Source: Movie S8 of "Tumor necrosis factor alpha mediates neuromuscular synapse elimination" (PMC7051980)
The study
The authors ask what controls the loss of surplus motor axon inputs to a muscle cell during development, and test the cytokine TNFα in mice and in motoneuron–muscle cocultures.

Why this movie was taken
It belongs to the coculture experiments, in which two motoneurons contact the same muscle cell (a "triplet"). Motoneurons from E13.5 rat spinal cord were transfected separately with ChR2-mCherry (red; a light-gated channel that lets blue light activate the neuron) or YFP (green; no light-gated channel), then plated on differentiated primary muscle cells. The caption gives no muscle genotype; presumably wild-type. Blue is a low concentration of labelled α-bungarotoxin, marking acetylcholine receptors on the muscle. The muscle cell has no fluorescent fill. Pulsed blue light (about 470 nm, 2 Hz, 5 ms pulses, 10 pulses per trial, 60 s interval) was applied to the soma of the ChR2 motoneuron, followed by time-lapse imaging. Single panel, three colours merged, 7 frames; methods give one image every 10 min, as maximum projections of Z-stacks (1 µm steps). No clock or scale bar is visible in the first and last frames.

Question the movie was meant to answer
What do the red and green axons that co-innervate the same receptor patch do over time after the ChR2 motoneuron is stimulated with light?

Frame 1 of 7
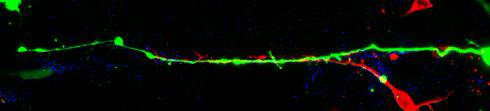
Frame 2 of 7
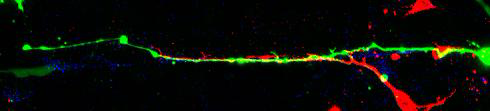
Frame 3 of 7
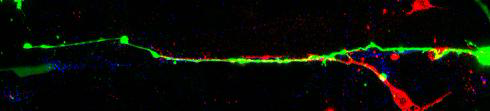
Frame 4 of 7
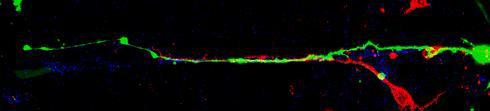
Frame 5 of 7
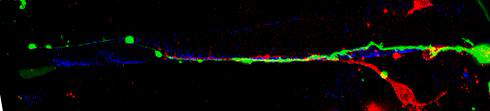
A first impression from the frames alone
A YFP axon kink becomes a mesh and then a crescent around a rounded mCherry body. Seen in the close-up: in frame 1 the YFP axon makes a smooth V-shaped dip beside a faint mCherry mass. In frames 2-5 mCherry fills this site and YFP there breaks into a fenestrated mesh with strong overlap. By frames 6-7 there is a distinct round mCherry body with a YFP/mCherry crescent on its soma-facing side, and the dip is no longer seen. The site moves away from the initial soma position, roughly along with the YFP soma. The notes do not explain this structure. Inference: the axon may wrap a rounded cell or large fragment, the body may be phagocytic and nibbling axon membrane, or a slack loop may be resolving around debris. It could also be an additional mCherry neurite, not part of the named ChR2 axon, touching the proximal YFP axon. Projection overlap cannot separate wrapping from uptake.

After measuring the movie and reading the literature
An axon's bend closes behind a moving red body
In one movie, a small round red-labelled body, possibly a cell, shifts along a green nerve fibre over seven frames while the V-shaped bend of the fibre that overlaps it closes into a short spur; whether the body causes this is untested, and there is no measured sign that it eats or cuts the fibre.

Three tests the claim needs cannot be run: depth sections, a cell marker, and a repeat. This is one site in one movie; 0 of 3 other coculture movies show it, but they view distal axons and are not controls.

Seen. Near its soma, the green unstimulated motor axon makes a V that overlaps a red body. The body is there from frame 1, dim, and brightens in frame 2, probably through focus or Z coverage. Its front shifts distally about 18 px in six intervals beyond two local landmarks, a result that holds at 4 of 5 thresholds. The V closes: the dark stretch between its limbs goes to zero at 5 of 5 thresholds. Its depth does not fall until frame 7, so it is not simply pulled flat, and a spur remains, which is the reported crescent. The axon is continuous in 7 of 7 frames. The reported mesh is at most a fork with a gap of a few pixels that appears only at low thresholds.

Tracking the two limbs changed my reading. The proximal limb moves 18 px distally and does most of the closing. The distal limb moves 8 px, then stalls after frame 4 while the red front continues. I therefore withdraw the idea that the body carries the distal limb along, and also that its tail is anchored: the tail end moves distally too, and its length depends on threshold.

Untested. The body may be a cell whose passage gathers the proximal limb behind it (about 40%). Nearly as likely, slack is shifting along the axon and the body is passive (about 35%): the soma edge moves distally about 8 px and the distal bulbs move proximally. Overlap at different depths remains possible. A nucleus was not established, so 'cell' is an inference.

Phagocytosis is unlikely but not excluded. Green outline area at the site plus flank starts and ends alike (259 and 261 px), though the site alone loses area in frame 7 and the red front is slightly above green background. Bleed-through is too weak to explain the overlap.

The source text, Fig. 5 and the full Fig. S8 caption deal with terminal retraction and retraction bulbs, not this site. The Fig. S8 image could not be opened.

Nearest known is axon-shaft zippering and loop collapse (PMC5478281); cells migrating on axons are also known (PMC3241675). Only the arrangement, one axon's own bend closing at a moving red body, is left as new, seen once. Interest is low.

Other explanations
1. Slack or tension redistribution in the axon, body passive or carried along: about 35%. For: soma edge about 8 px distally, distal bulbs about 9-17 px proximally; proximal limb does most of the closing. Against: depth does not fall until frame 7, and the site moves more than soma edge or axon corner.
2. Independent overlap in projection at different depths: about 15%. For: no Z data, coarse compressed pixels. Against: rear and spur remain together in 7 of 7 frames.
3. Swelling or blebbing of another mCherry neurite or a dying neuron: about 7%. For: thin red tail along the axon; no proven nucleus. Against: steady front displacement with the tail end also moving distally.
4. Phagocyte nibbling membrane: about 3%. Against: green outline area of site plus soma-side flank 259, 265, 289, 272, 266, 284, 261 px; green in the red front averages 8-10 over a background of 2-3 in frames 6-7; axon continuous in 7 of 7 frames. For or not excluded: site area alone falls from 199 to 163 px in frame 7; front green is slightly above background (maximum 62); acid quenching of YFP could hide uptake. The uptake test is uninformative where the limb overlaps the front (frames 1-4).

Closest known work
PMC5478281 (opened, passages), nearest: axon shafts zipper and loops collapse over about 10-20 min, governed by tension and adhesion; an immovable obstacle can keep a path from straightening. Same: shafts meeting and a loop closing. Differs: many axons in an explant network; here the two limbs of one axon at a moving body. Left as new: only that arrangement, seen once.
PMC3241675 (opened, passages): time-lapse of Schwann cells migrating along axons, many movies at 10 min intervals. Same: cells moving on axons. Differs: identified glia, sympathetic axons; no kink in the passages read.
PMC7963485 (opened, passages): axon trogocytosis by microglia, read from green label gained in microglia; no comparable gain here.
PMC3445819 and PMC5964317: not opened, abstracts only.

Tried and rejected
Drift as the cause of the front's movement: rejected with two local landmarks. Bleed-through: rejected. Mesh: threshold-dependent, 0-5 px of hole. Uptake: no convincing green inside, not excluded. Nucleus by rim against interior: not established. Anchored tail and distal limb carried by the cell: both my own earlier readings, withdrawn after a check. At threshold 0.25 frame 6 depth (16.4 px) and two distal-limb values (frames 2, 5) jump, from faint pixels; 0.35 also has the frame 2 jump. No scale bar in the movie, so no µm values.

